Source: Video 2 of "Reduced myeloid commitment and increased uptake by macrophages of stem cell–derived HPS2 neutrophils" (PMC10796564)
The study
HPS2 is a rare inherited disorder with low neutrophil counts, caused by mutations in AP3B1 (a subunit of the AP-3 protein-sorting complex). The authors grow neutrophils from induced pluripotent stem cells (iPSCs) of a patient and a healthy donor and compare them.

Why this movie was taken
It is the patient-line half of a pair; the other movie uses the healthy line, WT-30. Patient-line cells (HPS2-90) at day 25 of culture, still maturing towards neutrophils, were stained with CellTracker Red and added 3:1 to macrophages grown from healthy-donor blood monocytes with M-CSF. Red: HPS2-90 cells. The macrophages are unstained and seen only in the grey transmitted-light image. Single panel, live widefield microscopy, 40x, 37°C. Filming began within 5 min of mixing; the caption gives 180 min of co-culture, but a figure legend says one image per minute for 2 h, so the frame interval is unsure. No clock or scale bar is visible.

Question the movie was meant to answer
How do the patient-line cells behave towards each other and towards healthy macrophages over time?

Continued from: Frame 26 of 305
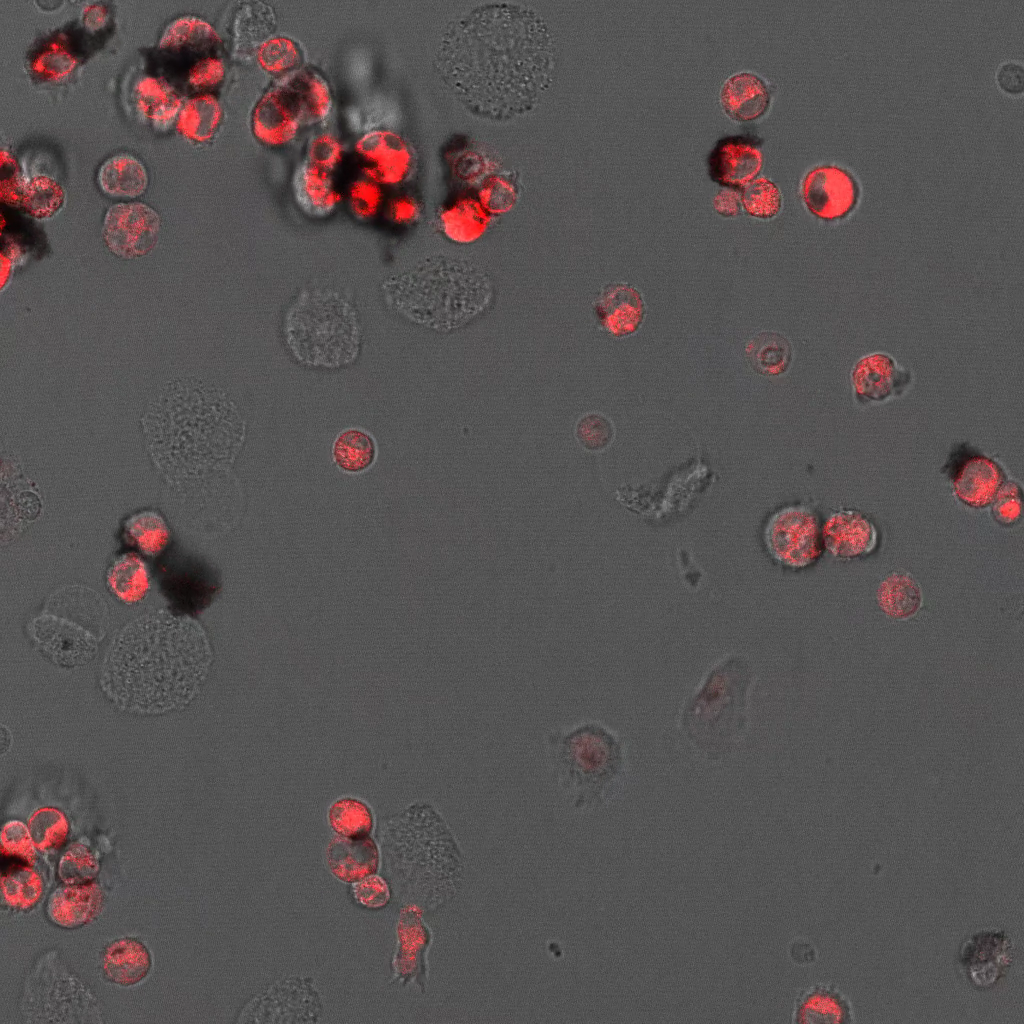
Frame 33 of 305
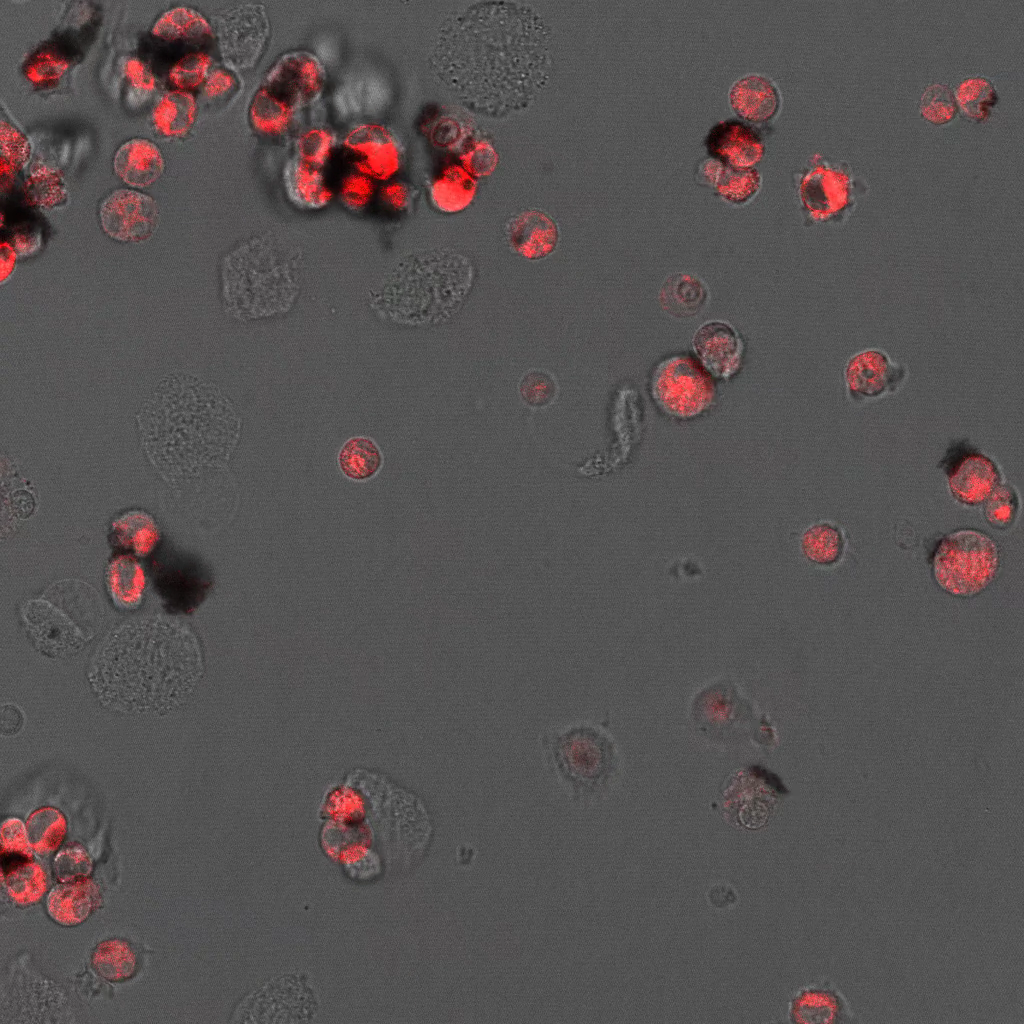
Patient cells are now diverging: one crawls free of its macrophage, while another begins to look injured. The elongated cell that had crossed the lower-left macrophage detaches with its CellTracker-filled body intact and leaves the field, so that long encounter ended without uptake. Its former partner then broadens around the flank of the three joined patient cells. This could be an early phagocytic embrace or simply spreading against them; no closed cup shows.

At upper right, a bright, smooth, round patient cell becomes knobbly partway through and stays so, with small protrusions around a dye-retaining body. Lasting blebs would fit early apoptosis, but cortical contraction could look similar, and no macrophage touches it.

The fast macrophage turns and narrows, its broad lamella no longer visible, probably retracting to repolarise. The dim patient cell it reached drifts away uneaten. The former crescent cell rounds up with another knobbly tail piece behind it, suggesting its rear repeatedly fails to release cleanly.

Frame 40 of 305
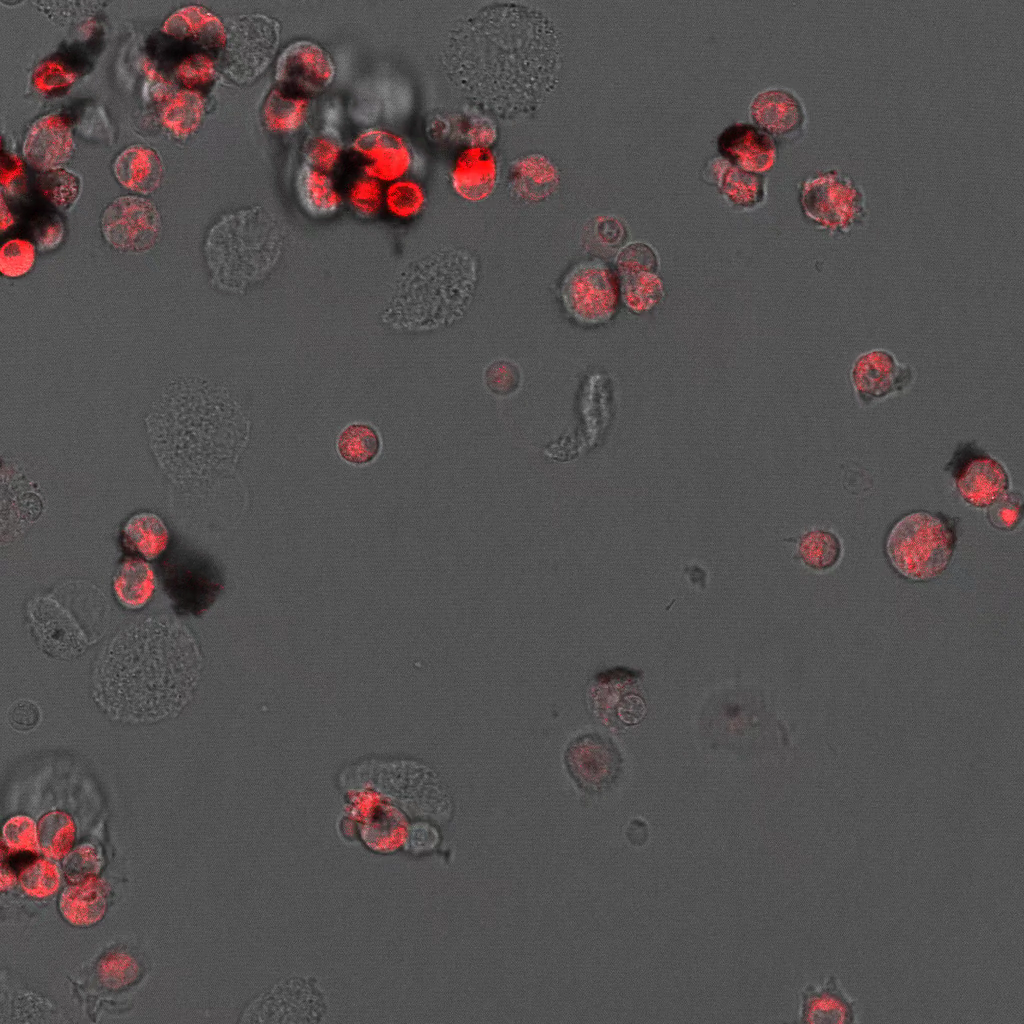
The macrophage holding the joined cells is rearranging its contact, not closing around them. It narrows into a band along one side while the group pivots against it, so the possible embrace in my last note has not progressed. The middle patient cell stays round, but the one beside it becomes lobed, its CellTracker patchy at the contact. That may be blebbing, ruffling or nibbling by the macrophage. The third member, clearly dye-filled before, turns grey as it leaves the focal plane, so its dimming does not mean dye loss.

At upper right, the knobbly patient cell stays covered in small protrusions over many frames, strengthening the case for apoptotic blebbing, though dye is retained and no macrophage comes near.

The crawling cell with the tail piece flattens until its dye nearly vanishes. A labelled cell carrying dark debris and a round, ringed body inside drifts past it; the body was there when the cell entered. Right of centre, a body beside a large patient cell resolves into a pale lobe and a labelled one, probably overlapping cells turning apart, or a large bleb. The group drifts together with other rounded cells, while the fast macrophage remains narrow and advances only slightly.

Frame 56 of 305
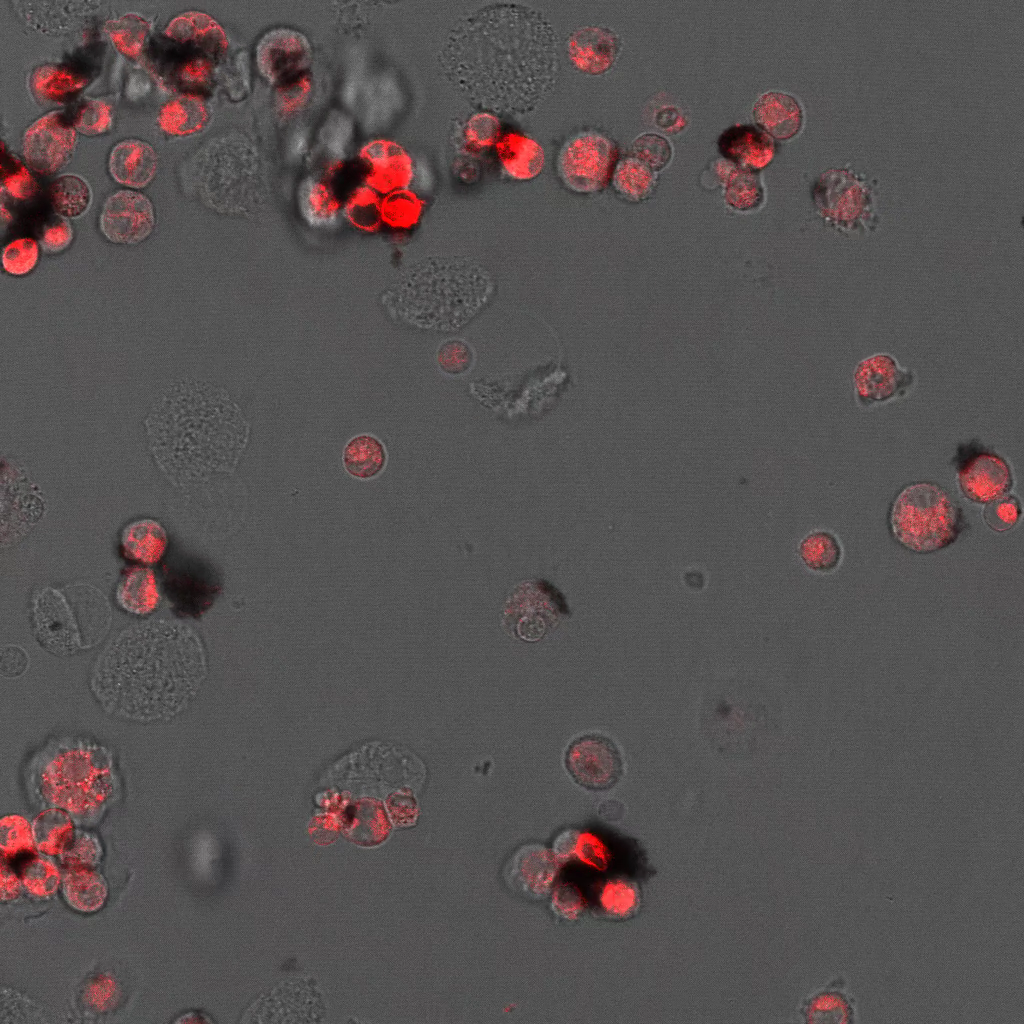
One patient cell is in lobes against a macrophage, and another is fading, so damage may be advancing, without clear uptake. Beside the macrophage with the joined cells, the lobed patient cell becomes a cluster of small labelled blebs while the rounder cell stays whole. The macrophage broadens along them, but no cup closes. The third member returns to focus with its CellTracker intact, confirming that focus made it look grey. At upper right, the knobbly cell dims and grows more ragged on one side, consistent with dying and leaking dye, though focus could contribute.

A large blurred cell above the lower-left cluster sharpens and shows scattered dye. It may be a labelled cell settling or a macrophage holding ingested material; I saw no cell enter it.

The fast macrophage swings its body around behind a broad, thin lamella, whose edge lies near a small patient cell. That lamella may have been too thin to see earlier, rather than retracted. Rounded cells and groups still drift together, and another labelled clump lands already joined.

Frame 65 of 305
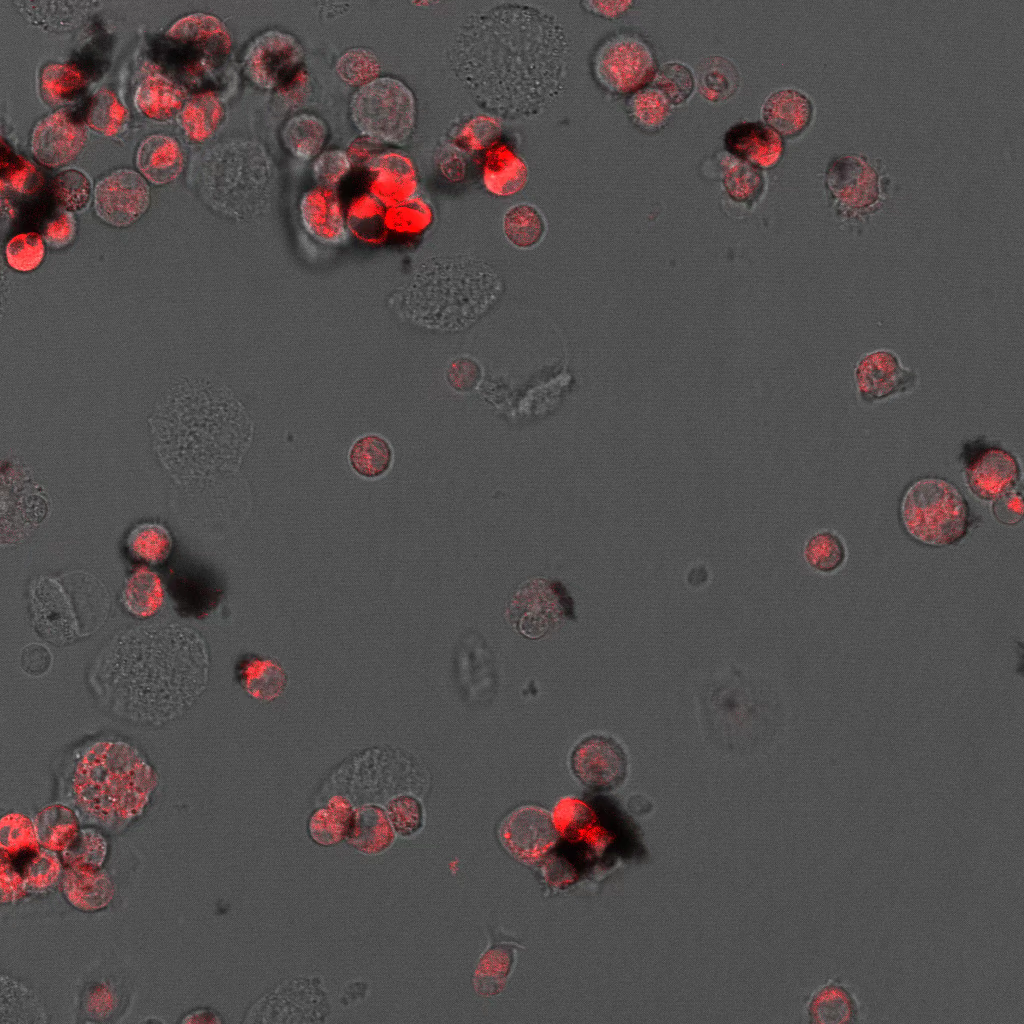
The damaged-looking patient cell beside the central macrophage is not falling apart. Its small blebs give way to two broad, smoother labelled lobes, which fits reversible blebbing driven by cortical contraction better than my last note's advancing damage, although rotation could hide some blebs. The macrophage keeps its contact without forming a cup. The upper-right cell is still knobbly but retains clear dye around a pale round area, so my suggestion of leakage also weakens.

The large cell above the lower-left cluster settles into focus and shifts away from it. CellTracker runs throughout its cytoplasm between many round, dye-poor vacuoles. This favours a labelled, possibly macrophage-like patient cell, a type such cultures can contain, though a macrophage with digested prey remains possible.

The fast macrophage stays put; the small patient cell now touches its body, without engulfment. Near the bottom, a newly visible patient cell is elongated with branched processes, suggesting motility. Other rounded cells keep landing; one with attached debris travels quickly, then slows, probably carried or rolling.

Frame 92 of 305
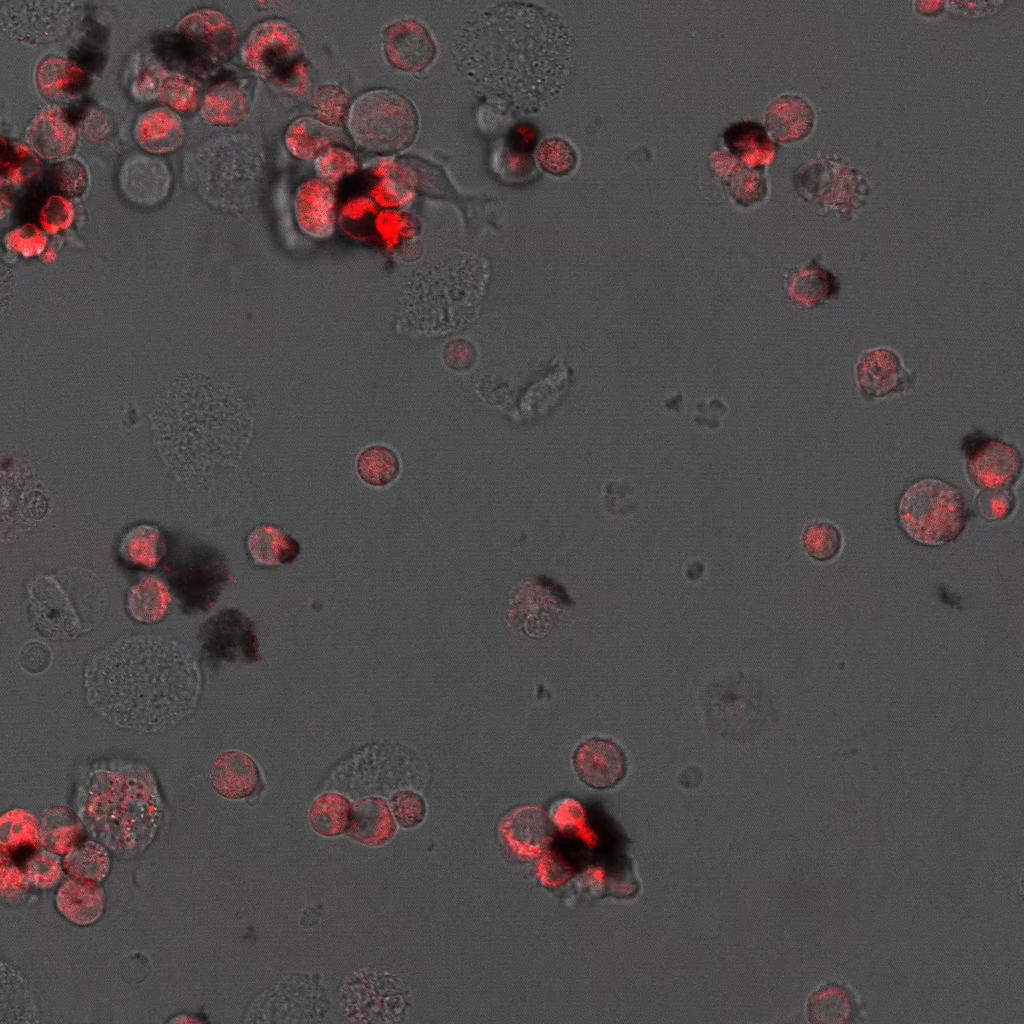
Patient cells now take opposite courses inside the clumps: at least one breaks up while another spreads and moves. In the large clump, a bright, smooth cell first gains a pale round swelling, then turns ragged and lobed around its dye-filled body. This lasting, worsening change suggests death more strongly than the earlier blebbing, although the swelling could be a neighbouring cell. No macrophage cup encloses it. A labelled cell in the far-left clump also becomes irregular, with a small fragment beside it.

From the large clump's far side, a thin, faintly labelled cell pushes out a broad process with branching tips toward the nearby macrophage. This looks like active spreading, probably by a patient cell leaving its neighbours; attraction is unproven.

The lobed cell against the central macrophage becomes single and smooth, supporting reversible blebbing and survival. The upper-right cell remains knobbly yet keeps its dye, so death there is still unsettled. At the bottom, a macrophage-like cell carries scattered dye, but I saw no uptake. The vacuolated cell's dye grows patchier, leaving its identity open.

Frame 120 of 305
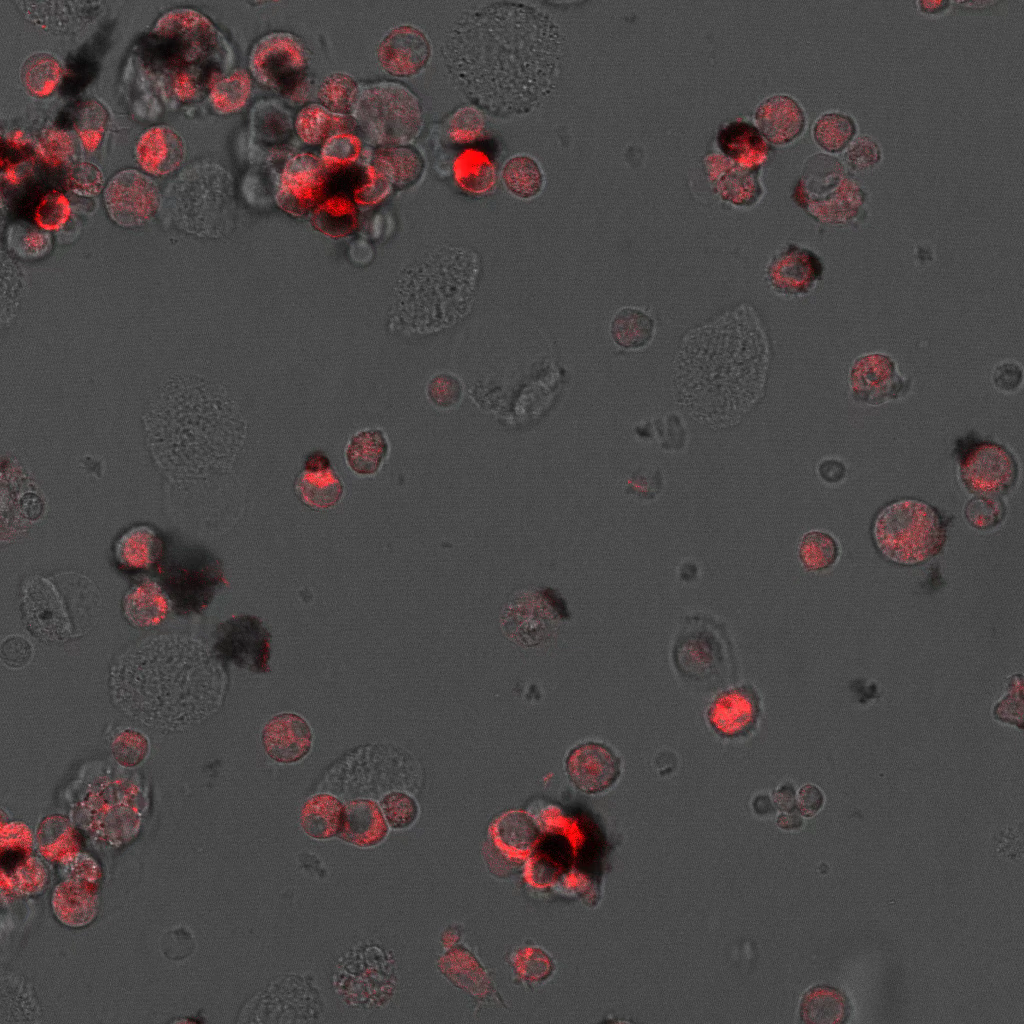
The patient cells keep switching between spreading and rounding, and the macrophages still eat none that I can follow. In the large clump, the branched cell withdraws its process within a few frames and ends as a compact, CellTracker-filled sphere among its neighbours. That confirms it as a patient cell, and corrects my idea that it was leaving. The ragged cell nearby shrinks to small bright pieces and then disappears, while pale, dye-poor bodies linger at the clump's edge. This fits fragmentation with dye loss, although the clump turns and could hide it.

At lower right, a round patient cell with fine processes touches the faint crawling cell that flattened earlier. Within about ten frames the flat cell pulls itself into a bright ball, while the newcomer spreads and dims. The returning brightness shows its dye had been spread thin, not lost; whether contact triggered the contraction is unknown. A many-lobed labelled cell also lands nearby, and its lobes merge into a few larger ones.

The upper-right cell loses its knobs, and a pale, dye-poor swelling now fills one side, perhaps a large bleb or vacuole. Elongated patient cells crawl in at the bottom. A newly arrived macrophage is broadly spread within a few frames. The three joined patient cells remain against theirs, still not engulfed.

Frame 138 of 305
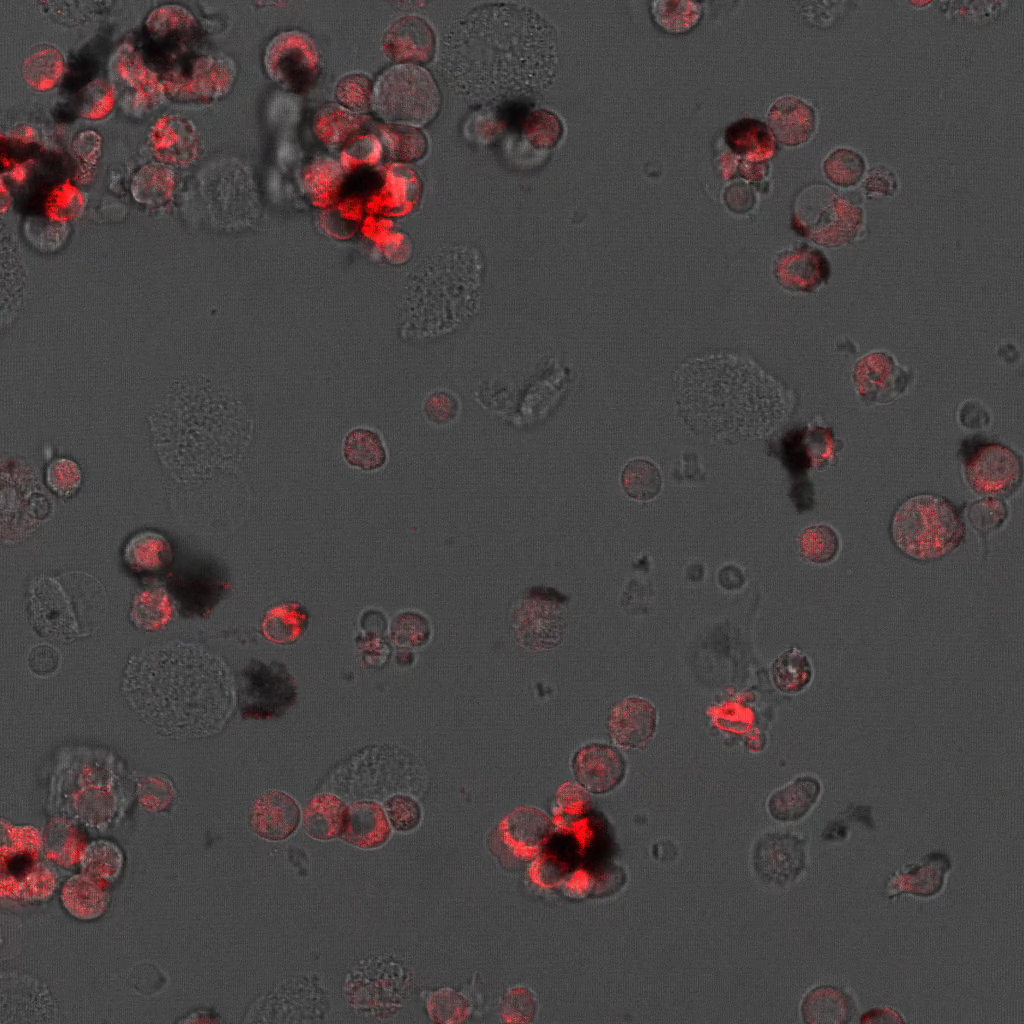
Several patient cells bleb or break into lobes within the same short span, and no macrophage takes them. At lower right, the cell that had just contracted into a bright ball crumples within a few frames into a ragged, still dye-filled body with small pieces around it, the strongest candidate for death so far. Its flat partner stays pale, with a long thin fibre. At upper right, a labelled cell in the small cluster bulges into several lobes, as in apoptotic fragmentation. Beside the small macrophage near the large clump, two smooth cells turn rough and patchy almost together; whether they are dying is open.

Lobes alone still do not predict death. The many-lobed cell at lower right has drawn into a smooth peanut shape, another lobed group that lands near the centre is down to two or three rounder bodies, and a lone knobbly cell beyond it is round and smooth again. The upper-right swollen cell keeps its pale dome, with dye pushed to one side.

A macrophage right of centre broadens toward a newly landed, debris-laden patient cell, perhaps probing it. In the vacuolated cell, a round, weakly labelled profile has stayed inside the outline for many frames, so it need not be a newly swallowed cell. The three joined cells gain a fourth that drifts in, still without a cup.

